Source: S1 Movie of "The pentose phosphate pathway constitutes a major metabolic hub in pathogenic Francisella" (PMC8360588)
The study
The authors inactivate genes of the pentose phosphate pathway, a sugar-processing pathway, in the intracellular bacterium F. novicida, and compare the mutants with wild-type bacteria in macrophages, in flies and by proteomics and metabolomics.

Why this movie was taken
It is the wild-type reference for a set of movies of macrophages infected with different strains. Mouse J774.1 macrophage-like cells with red nuclei (nuclear mKate2) were infected with wild-type F. novicida constitutively expressing GFP (green) at 100 bacteria per cell, in high-glucose medium. After 1 h the cells were washed, and gentamicin was kept in the medium to act against bacteria outside cells. Grey is the phase image. Single panel, IncuCyte S3, 20X objective, one image every 20 min for 48 h; clock in hours:minutes at top right. Scale bar 200 µm.

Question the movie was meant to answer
Over two days, how do the green signal and the macrophages change, in which cells is green seen, and how does it differ from cell to cell?

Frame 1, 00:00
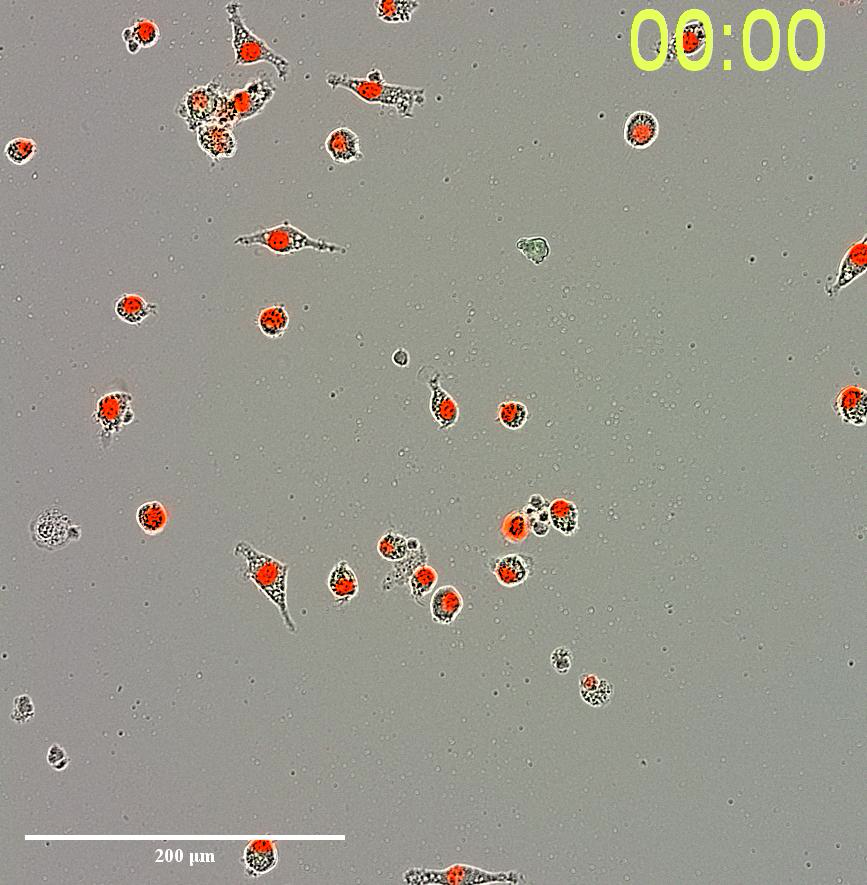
Two organisms share this dish: macrophage-like J774.1 cells, which engulf and digest microbes, and *F. novicida*, which survives being engulfed. From other work, the bacterium uses a type VI secretion system to break out of its phagosome, often within the first hours, and multiplies in the cytosol on host nutrients. Host sensors such as AIM2 can detect DNA from bacteria that lyse there and trigger pyroptosis, an inflammatory death. Because GFP is constitutive, its rise in a cell should mainly report bacterial number, while gentamicin limits growth outside cells. This wild-type run sets the pace against which pentose phosphate mutants will be judged.

At the start, the macrophages are sparse and mostly intact, with mKate2 in their nuclei. Some are spread into spindles and adherent; many are rounded, with granular, vacuole-rich cytoplasm. A few shrunken or fragmented bodies lack mKate2 and are probably dead cells or remnants, so some loss precedes any visible bacterial growth. No nucleated macrophage shows clear GFP. That does not mean they are uninfected: a few bacteria per cell would probably fall below detection at this magnification. The one faint GFP-channel signal lies in a shrunken body without a nucleus, possibly autofluorescence of a dying cell.

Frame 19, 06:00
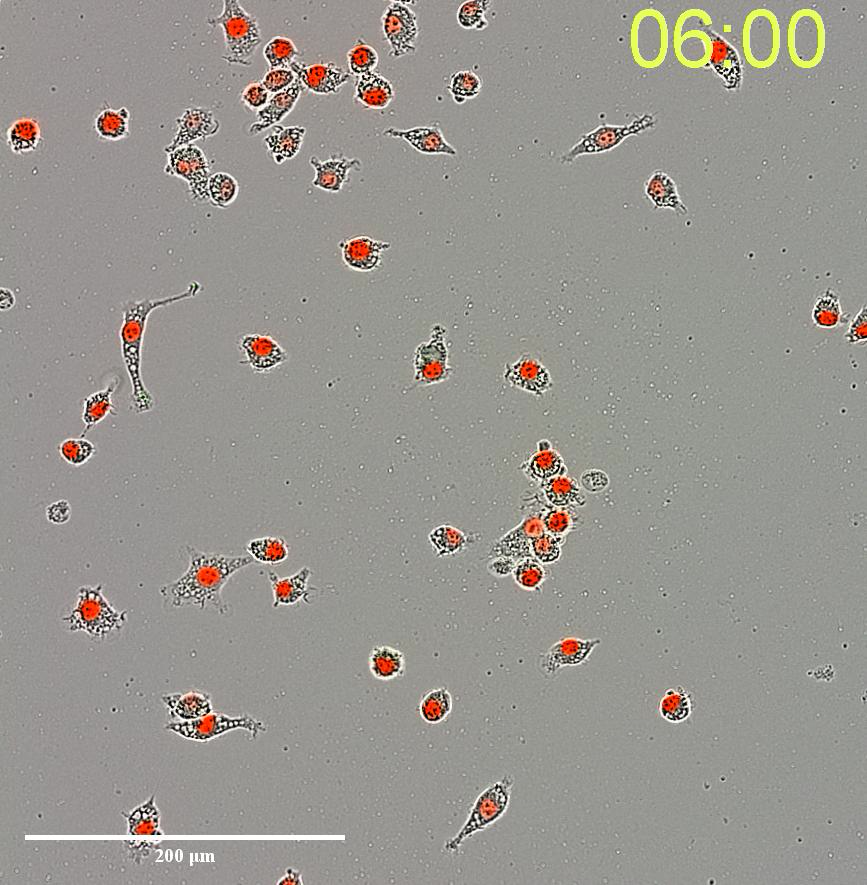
Over these six hours the macrophages mostly behave like a healthy, growing culture, and the infection stays largely hidden. They crawl, spread and regroup, and mKate2-positive nuclei rise from about 30 to about 50. Division explains part of this: near the central cluster, one cell rounds up at about 02:00 with mKate2 spilling through its cytoplasm, as expected when the nuclear envelope opens in mitosis, and a close pair replaces it by 03:00. Another tight pair appears at 04:00. Migration into view probably adds the rest.

GFP is only a hint, in a few living cells: at one end of an elongated macrophage, around the edge of a rounded one, and in a smooth compartment beside a nucleus that persists from 01:20. These may be early bacterial clusters, but the compartment could equally hold engulfed debris. Most cells lack detectable GFP, consistent with bacteria few in number, still adapting or absent. No wave of macrophage death has begun.

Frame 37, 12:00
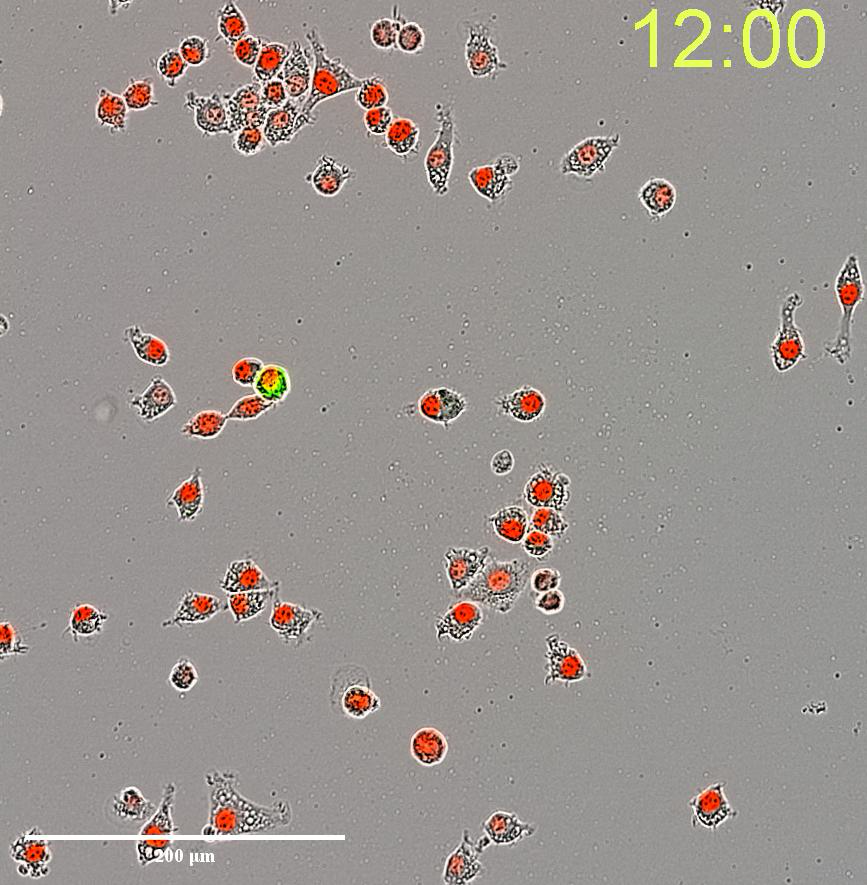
The infection has broken into the open in one macrophage while most of its neighbours still look uninfected. The elongated macrophage with GFP at one end contracts into the left-hand group, where its GFP forms patches by 08:40, strengthens, and by 12:00 fills the periphery of a rounded cell that keeps its mKate2 nucleus. The faint early cluster was therefore probably a true infection, and a rise this steep probably means bacteria multiplying freely in the cytosol. Touching cells stay dark, so contact has not yet produced visible spread. A second macrophage of this group carries only a speck or two of GFP.

The smooth compartment beside a nucleus has not brightened in six hours, which now favours engulfed debris over growing bacteria. The rounded macrophage with faint peripheral GFP has not filled either. At 12:00 it spreads a thin, clear veil from one side, as at 04:40, while its nucleus stays intact; this looks like the ruffling membrane of a living phagocyte. Its weak signal may be a few contained bacteria or autofluorescence.

Elsewhere the culture keeps dividing: fresh daughter pairs recur, and nuclei reach about 60.

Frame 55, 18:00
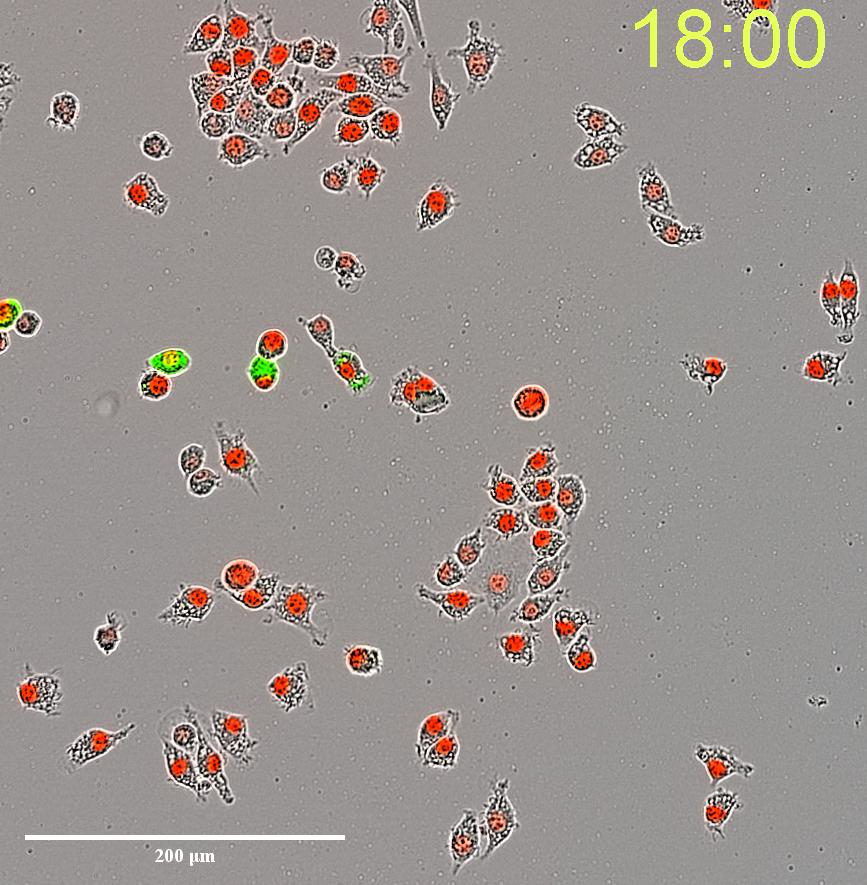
The infection now expands in two ways: an infected macrophage divides, and further cells become GFP-positive. The bright cell is fully rounded at 12:20 with mKate2 spread through it, and by 12:40 it has split into two touching GFP-filled bodies, which drift apart, each with an mKate2 nucleus. Mitosis has apparently shared the bacteria between daughters, so even a heavy load did not block division or kill the host. By 18:00 the bacteria fill much of both cells, yet each touches a GFP-dark neighbour.

A third macrophage, probably one that had touched a daughter, leaves with GFP specks by 15:20 and has clear patches by 18:00. Its bacteria could have come by cell-to-cell transfer (trogocytosis, the exchange of membrane and cytoplasm, is known for *F. tularensis* [PMC4786427]) or from its own late-growing initial infection. A fourth GFP-positive cell lies at the field's edge.

The macrophage with the smooth compartment also enters mitosis at 12:20 and elongates with mKate2 at both ends at 12:40, but its halves stay joined and two nuclei re-form in one cell by 13:40. The bulky inclusion perhaps blocked cytokinesis. Elsewhere the mostly GFP-negative population keeps dividing, to about 80 nuclei.

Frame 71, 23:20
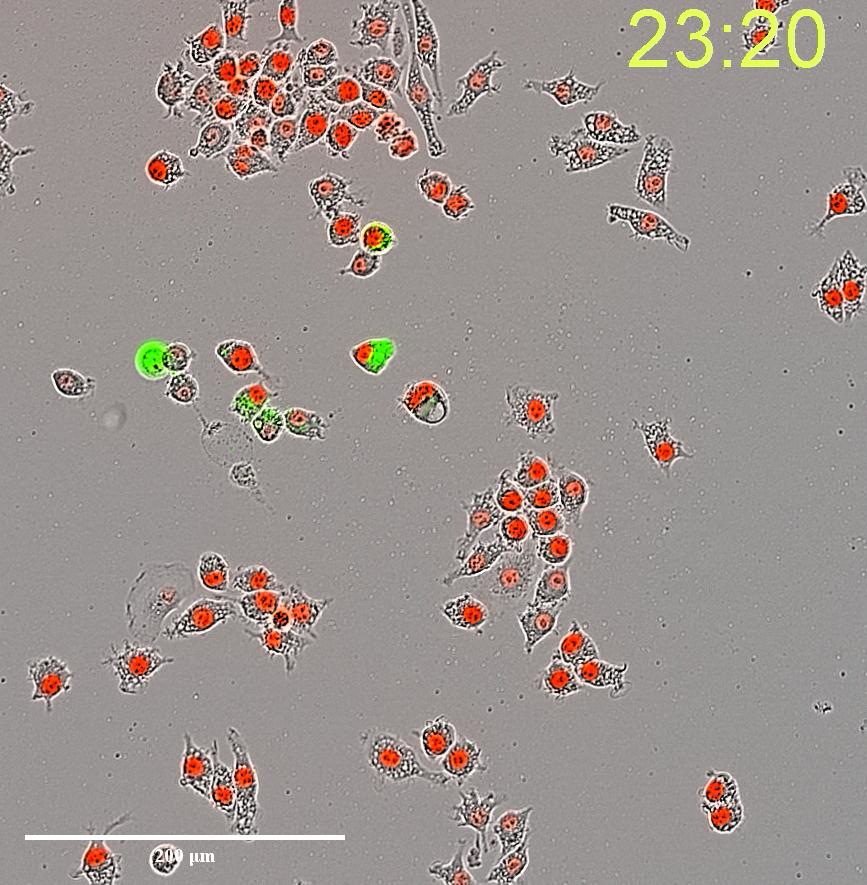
The infection has now reached its destructive stage: both heavily loaded daughter macrophages lose their mKate2 nuclei by 21:40 and become round, almost uniformly GFP-filled bodies. One swells markedly, persists to 22:40, then bursts by 23:00 in a spray of fine specks. The spray clears by 23:20, leaving three neighbouring macrophages with patchy GFP. They have probably engulfed bacteria or bacteria-laden debris, a route that could shelter bacteria from gentamicin. This fits membrane failure and lysis, though pyroptosis is unproven. The other body remains intact.

The third infected macrophage fills with GFP but keeps its nucleus, now pushed aside. The neighbour that had pressed against the left-hand daughter without GFP pulls away at 19:20 and carries GFP patches by 19:40, which fill much of it by 23:20. That timing favours transfer by contact followed by growth.

Heavy load is not needed for death. A spread macrophage with only a few GFP specks floods its cytoplasm with mKate2 at 18:20 and by 18:40 is a flat ghost around a shrunken nucleus. Such sudden nuclear leakage looks like lytic death, from few bacteria or unrelated stress. Most cells remain GFP-dark.

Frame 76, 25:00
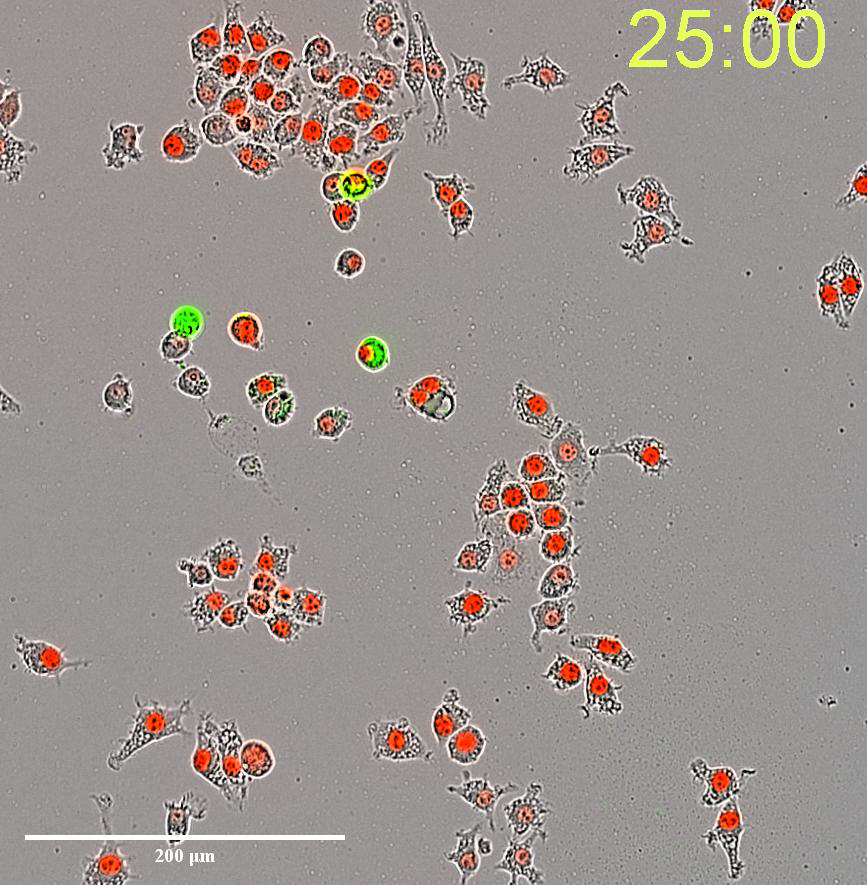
After the burst, the released bacteria seem to be taken up without yet taking off. The three macrophages at the burst site keep their nuclei, but their patchy GFP shrinks and dims into a few clusters over 100 minutes. They may be digesting engulfed bacteria or GFP-laden debris, though compaction or loss of fluorescence in acidic phagosomes could look the same. A nearby macrophage, the burst cell's former neighbour, extends by 24:40 with small GFP specks at one end, then rounds up with only a faint GFP rim, so exposure has probably widened.

The remaining GFP-filled, nucleus-free body stays intact while neighbouring macrophages touch it and it shifts with them, still without clear GFP of their own. The third infected macrophage rounds up, its small nucleus pressed aside. In the macrophage that left the left-hand daughter carrying bacteria, GFP strengthens and mKate2 loses its clear nuclear outline, from mitosis or failing nuclear integrity; it now touches the large GFP-dark cluster. Uninfected-looking cells still divide, one producing a pair by 24:00.

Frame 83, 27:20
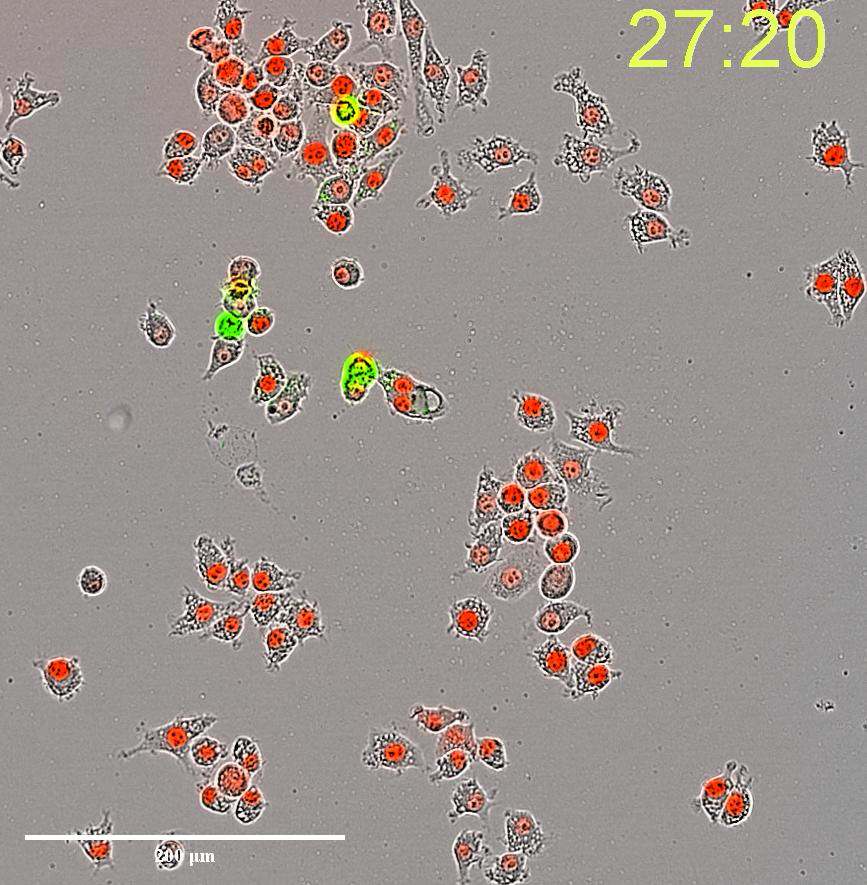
Infection is now passing along two routes, inheritance and close contact. The rounded macrophage with the faint GFP rim was in mitosis: by 25:40 it has split into two mKate2-positive daughters. GFP then strengthens in one and stays faint in the other, suggesting uneven sharing of bacteria, although this pair also touches the GFP-filled body and may be taking up material from it.

The third infected macrophage is met by a neighbour around 25:40. By 26:40 GFP surrounds both, and at 27:20 they form one elongated mass with mKate2 at each end. Engulfment of the infected cell, fusion or simple overlap could explain this.

The infected macrophage at the edge of the large cluster moves into it without dividing. Its mKate2 stays mixed with GFP, which favours failing nuclear integrity over mitosis. Several neighbours gain faint GFP patches, probably acquired through contact, but none fills yet. The macrophages at the burst site remain weakly speckled, so uptake there still has not become obvious growth.

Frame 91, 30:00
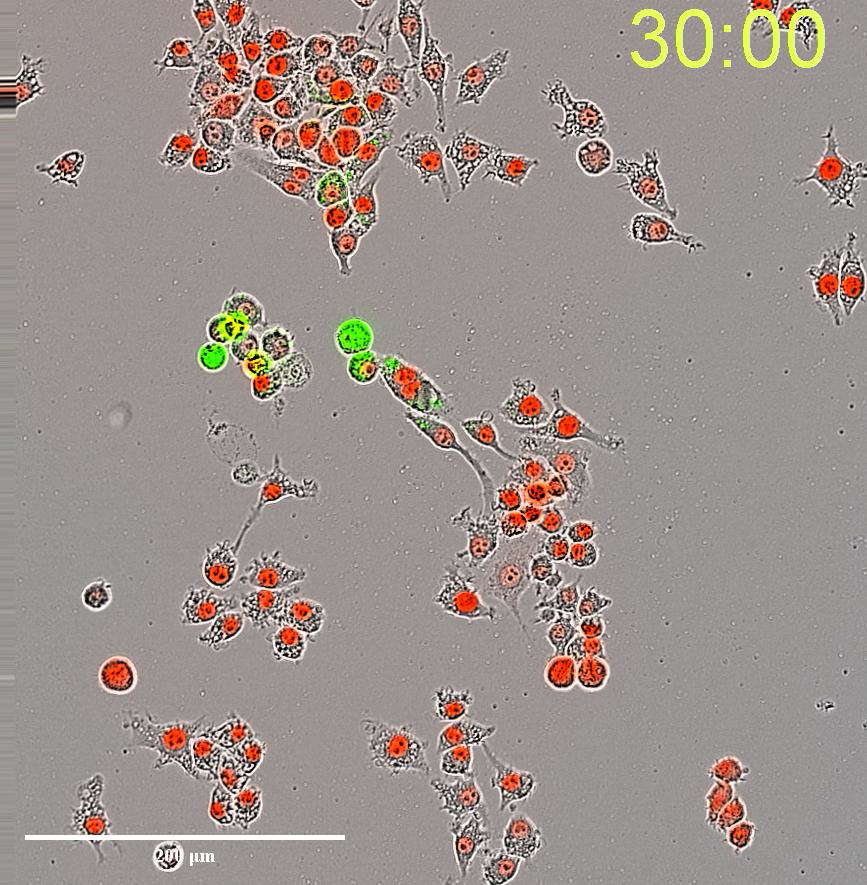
Infected macrophages are now dying in different ways and seeding those around them. In the large cluster, the infected macrophage that crawled in bursts around 28:20: its GFP spreads into a haze, then leaves dim patches in or on several neighbours by 28:40. This favours lytic death and renewed uptake, though pyroptosis remains unproven. The third infected macrophage instead loses its mKate2 and swells into a GFP-filled sphere by 28:20, intact through 30:00. Its neighbour separates with its own nucleus, which rules against lasting fusion, and carries increasing GFP. The binucleate macrophage that holds the smooth compartment, now beside a large vacuole, gains GFP patches and reaches this neighbour by 30:00.

Both mitotic daughters now have strong GFP and retain mKate2, so the dimmer one has probably caught up through bacterial growth. Near them, a weakly labelled macrophage, probably from the burst site, swells at 28:40 and becomes a pale ghost without mKate2, so death need not follow visible filling. Most GFP-dark cells persist, and a distant pair becomes four.

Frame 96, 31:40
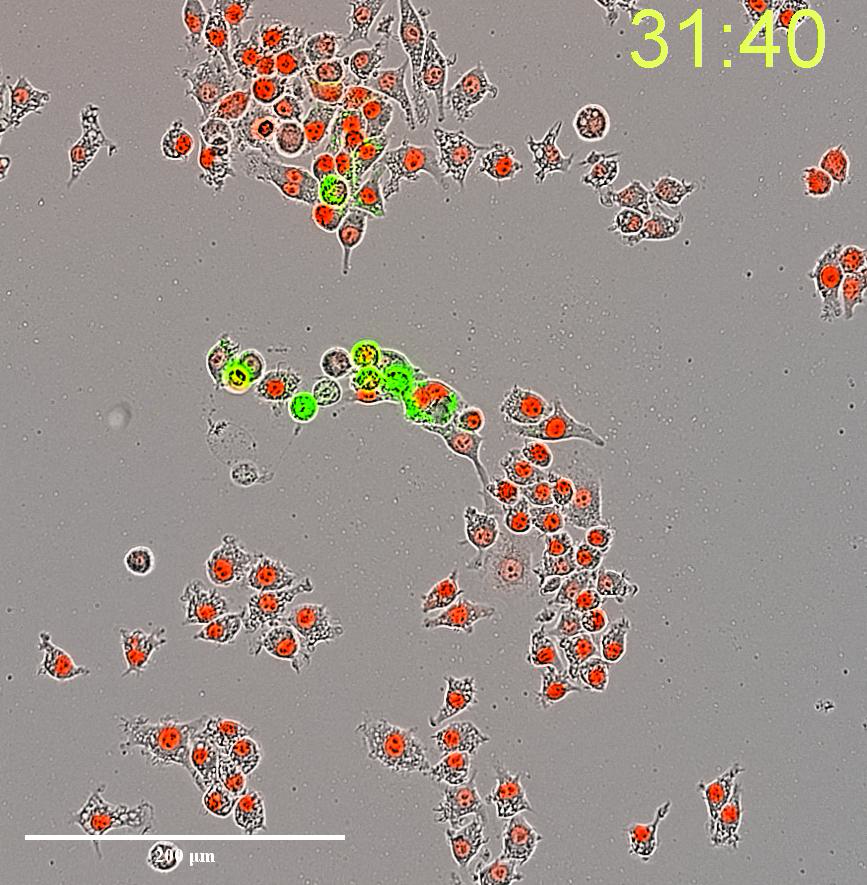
Bacteria acquired by contact now seem to be growing in new hosts. The binucleate macrophage separates from its infected neighbour at 30:20, yet its GFP rises from patches to surround its large vacuole by 31:20 while both nuclei stay intact. Because most of this rise follows separation, intracellular growth probably contributes, though some redistribution or further uptake is possible. In the large cluster, one macrophage speckled by the earlier burst also brightens.

The two infected groups join as one mitotic daughter crawls to the GFP-filled sphere and a long-tailed, GFP-dark macrophage moves between them. By 31:40 the sphere is pressed between GFP-rich cells and the binucleate host, so its outline is hard to follow, but no haze or specks spread from it as in the earlier bursts. The nucleus-free body of the first pair remains intact.

Distant GFP-dark cells still divide, one rounding at 30:40 and becoming two by 31:00, so infection remains a local chain within an expanding population.

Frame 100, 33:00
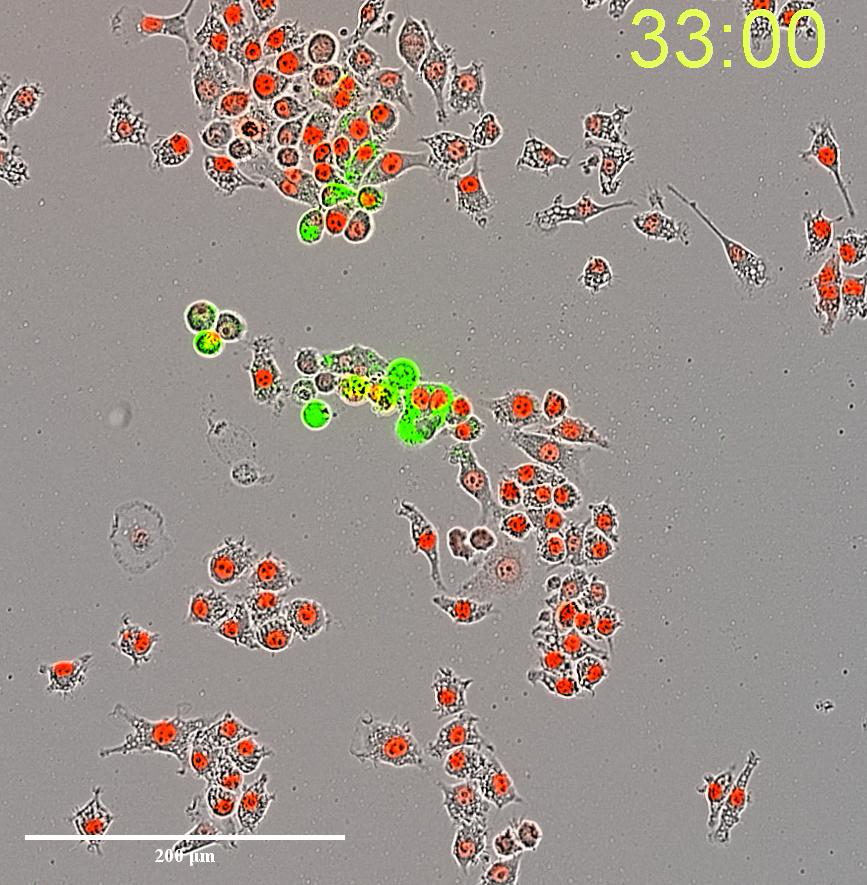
The bacteria keep spreading by inheritance and contact while some loaded hosts remain intact. In the large cluster, the brightest rounded macrophage elongates at 32:00 and becomes two GFP-positive bodies by 32:20, probably through division of a heavily infected cell. Neighbours there retain GFP patches, and one touching this pair rounds up with stronger GFP.

The GFP-filled sphere has survived the crowding and is round and distinct at 33:00. The binucleate macrophage beside it carries intense GFP in a swollen lobe but keeps two clear nuclei. Two strongly GFP-positive neighbours have mKate2 mottled with GFP, perhaps from failing nuclei or simply bacteria lying over them. A spread macrophage pressed against them now has GFP patches, probably acquired by contact.

GFP-dark cells divide even beside this group, with several new pairs, so infection remains local.

